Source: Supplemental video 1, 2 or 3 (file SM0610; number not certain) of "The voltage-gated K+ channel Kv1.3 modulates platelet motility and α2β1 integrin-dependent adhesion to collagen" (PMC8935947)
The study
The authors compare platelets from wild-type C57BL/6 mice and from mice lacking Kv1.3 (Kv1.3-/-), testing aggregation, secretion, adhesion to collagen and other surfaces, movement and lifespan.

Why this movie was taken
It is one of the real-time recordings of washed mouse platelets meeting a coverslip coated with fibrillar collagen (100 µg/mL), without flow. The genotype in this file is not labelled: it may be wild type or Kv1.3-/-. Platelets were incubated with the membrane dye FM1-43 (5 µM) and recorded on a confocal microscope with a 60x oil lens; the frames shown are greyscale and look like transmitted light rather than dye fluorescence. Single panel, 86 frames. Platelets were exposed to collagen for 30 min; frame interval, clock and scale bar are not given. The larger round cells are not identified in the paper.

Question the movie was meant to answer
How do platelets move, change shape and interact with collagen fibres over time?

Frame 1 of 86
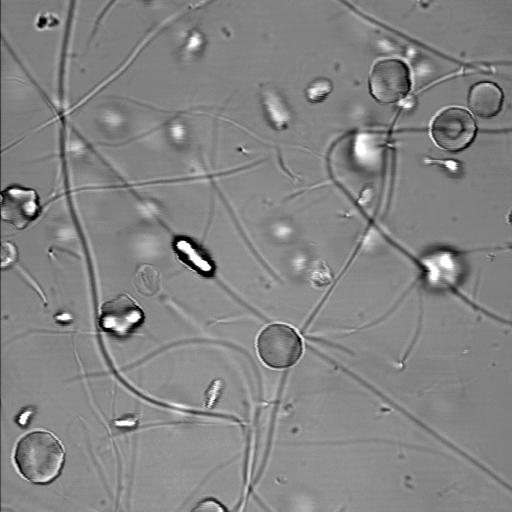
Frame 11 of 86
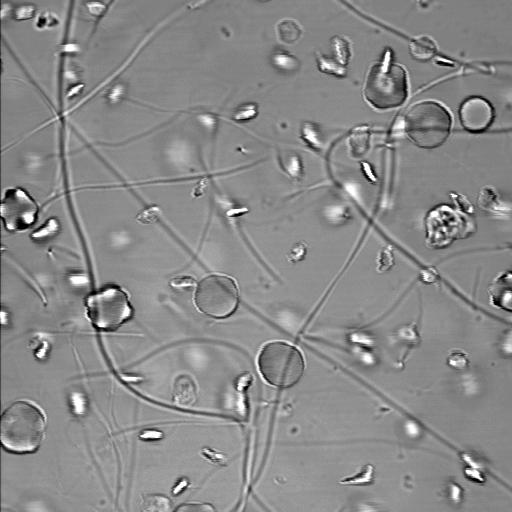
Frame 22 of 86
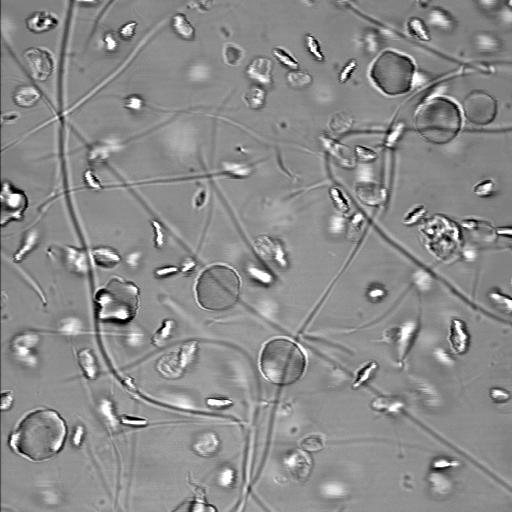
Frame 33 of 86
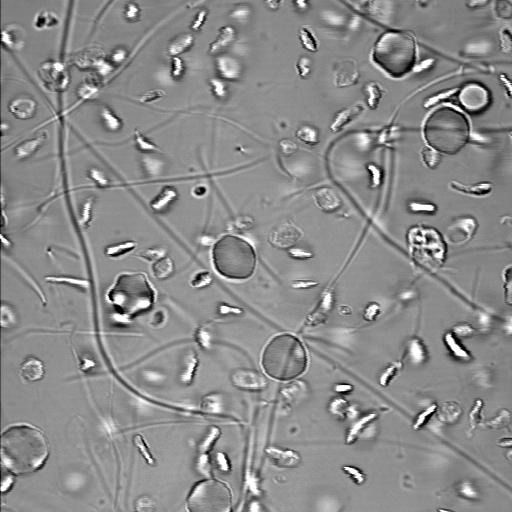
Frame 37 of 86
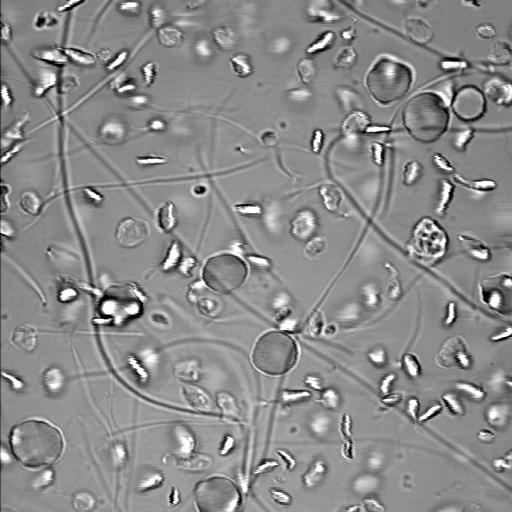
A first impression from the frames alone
Barbell and long-tailed platelet-sized bodies: possible preplatelets or dividing platelets, not only tethers. Seen: a body with a bead joined by a thin neck is present at frames 1 and 3, before platelets crowd the field, and a similar one lies nearby at frame 8. Two-ended or long-tailed bodies appear in the same small region at frames 27, 30, 32, 33, 35 and 37. Established: barbell-shaped proplatelets and preplatelets occur in blood and can split into two platelets. Inference: some tailed forms that the notes read as filopodia or stretched membrane may have arrived as barbells. That would matter in a study that also measures platelet lifespan. Whether it is one cell throughout cannot be proved at this sampling.

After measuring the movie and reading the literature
Barbell platelets: one turning disc, one tailed
One platelet-sized body that looks like a barbell early in the movie is probably a lopsided, ring-like disc seen from the side, while a second body some 25 frames later really has a broad tail and was not seen to split.

The tests that would settle this, a tubulin stain, a z-stack and a frame clock, are not available, so what these bodies are remains untested. What can be seen is that the barbell and tailed shapes are real and come from at least two bodies.

The first, at frames 1-3 and again at frame 8, has a large head, a thin neck and a small bead. At frame 5 a ring with a lump on one side appears in its place, and at frame 12 a tilted form. A similar body later changes between ring and rod over one or two frames, up to about frame 47. The simplest reading is one lopsided, thin-centred disc turning over: the lump gives the head, the far rim the bead. This is one body, and the link between barbell and ring rests chiefly on one frame, next to a blurred one; later identity crosses gaps of 7 and 11 frames.

A size test came out mixed. Over 11 ring and 10 rod frames the median long axis is 43.7 px against 38.5 px (p = 0.02, but 0.07 and 0.14 at other thresholds), with overlapping ranges. A round rigid disc should give equal lengths, so that simple form is not shown; an egg-shaped disc could. Untwisting of a preplatelet ring into a barbell should make rods longer, which is not seen, but without a clock that rival stays open. I put the turning disc at about 65%.

The second body is tailed in 13 of 13 frames, 26-38, in flat as well as side view; it bends at the join, touches no visible fibre throughout and is not seen to sever. At about 47 px it lies near the 95th percentile of detected objects. It may be a preplatelet or a platelet with a broad protrusion.

The other transmitted-light movie has tailed platelets too, but with thin or forked tails like filopodia, and the same share of long objects, 10.9% against 11.0%, a weak count because touching pairs are included. No difference between recordings is shown, and genotypes are unlabelled.

The source paper's passages on this experiment and Figures 2-6 do not report barbells or preplatelets. Dumbbell and comma forms are already filmed in washed mouse platelets on VWF under flow, and barbell preplatelets in mouse blood are known. What is left is a single unstained sighting without flow.

The first reader was right that at least one tailed body is not a tether; the headline barbell is more likely a viewing angle than a dividing platelet.

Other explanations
Body A as a preplatelet changing between disc and barbell, about 15%: gives the same pair of shapes. Against: the shape changes over one or two frames, and rods are not longer than rings, whereas untwisting should lengthen them (inference). The unknown frame interval keeps it open, and the non-constant long axis is a point in its favour.
Body A's early barbell and the later ring as different cells, about 15%: the gaps at frames 9-16 and 19-30 allow it for the later ring; frame 4-5 is the weak point for the early one.
Two discs touching by chance, about 5% for A, 15% for C: touching pairs are common, but C stays joined for 13 of 13 frames while turning.
Tether or filopodium: neither A nor C is seen fixed to a fibre, and C's tail is broad and flat; thin tails in SM0597 and SM0562 fit filopodia.
Fibril beneath one platelet: rejected for both; the whole shape moves and turns while fibres stay still.
Line-scan distortion: explains jagged edges, not shapes held over many frames.
What the ring is (odd platelet, vacuolated or ballooned platelet, red-cell fragment) is undecided; a rod-like profile argues against a spherical balloon.

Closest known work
Nearest: PMC3667798 (passages opened). Washed mouse platelets moving on VWF at 1800 s-1 included dumbbell, figure-8, comma and multibodied forms in wild-type and Vwf-/- blood; no proplatelet was visible in the static wild-type sample. Same: washed mouse platelets, live imaging, dumbbell and tailed shapes. Differs: flow, VWF, tubulin stain. What is left as new: only one tailed body (C) seen drifting free without flow in this preparation, and the caution that one barbell (A) may be a ring seen from the side. The paper also summarises human washed platelets becoming dumbbell-shaped and producing progeny; that work was not found open.
PMC7614665 (passages opened): barbell and giant preplatelets, rare on control mouse smears, easily found in Crlf3-/-. Same: barbell forms in mouse blood. Differs: smears, another gene.
PMC6678703, PMC6374996 (opened by word search, no match).
PMC6012506, PMC5459805 (not opened, search result only): collagen-induced ballooning; differs, as body A is flat and free.
No Kv1.3-/- proplatelet paper surfaced.

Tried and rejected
The claim in my first draft that ring and rod lengths are equal was dropped: with 11 ring and 10 rod frames the medians differ, 43.7 and 38.5 px, against my reading as a round rigid disc. The positive long-short correlation (rho 0.60-0.68) also fails to show a constant long axis. Boxes were hand-placed, so pixels of neighbours may inflate some rings. One ordinary disc measured 28.7 x 22.4 px, a single control only. The competitor count was discarded as unreliable. Fixed-threshold whole-field segmentation merged objects; adaptive contours caught only part of several rings. The whole-field count showed no excess of long objects over SM0597 (11.0% against 10.9%), which goes against a special abundance here. A long-tailed body at lower right, frames 24-28, is only compact from frame 29: tilt, retraction or exchange cannot be separated. Following C past frame 38 is probable, not certain. No diffusion estimate, for lack of a clock.

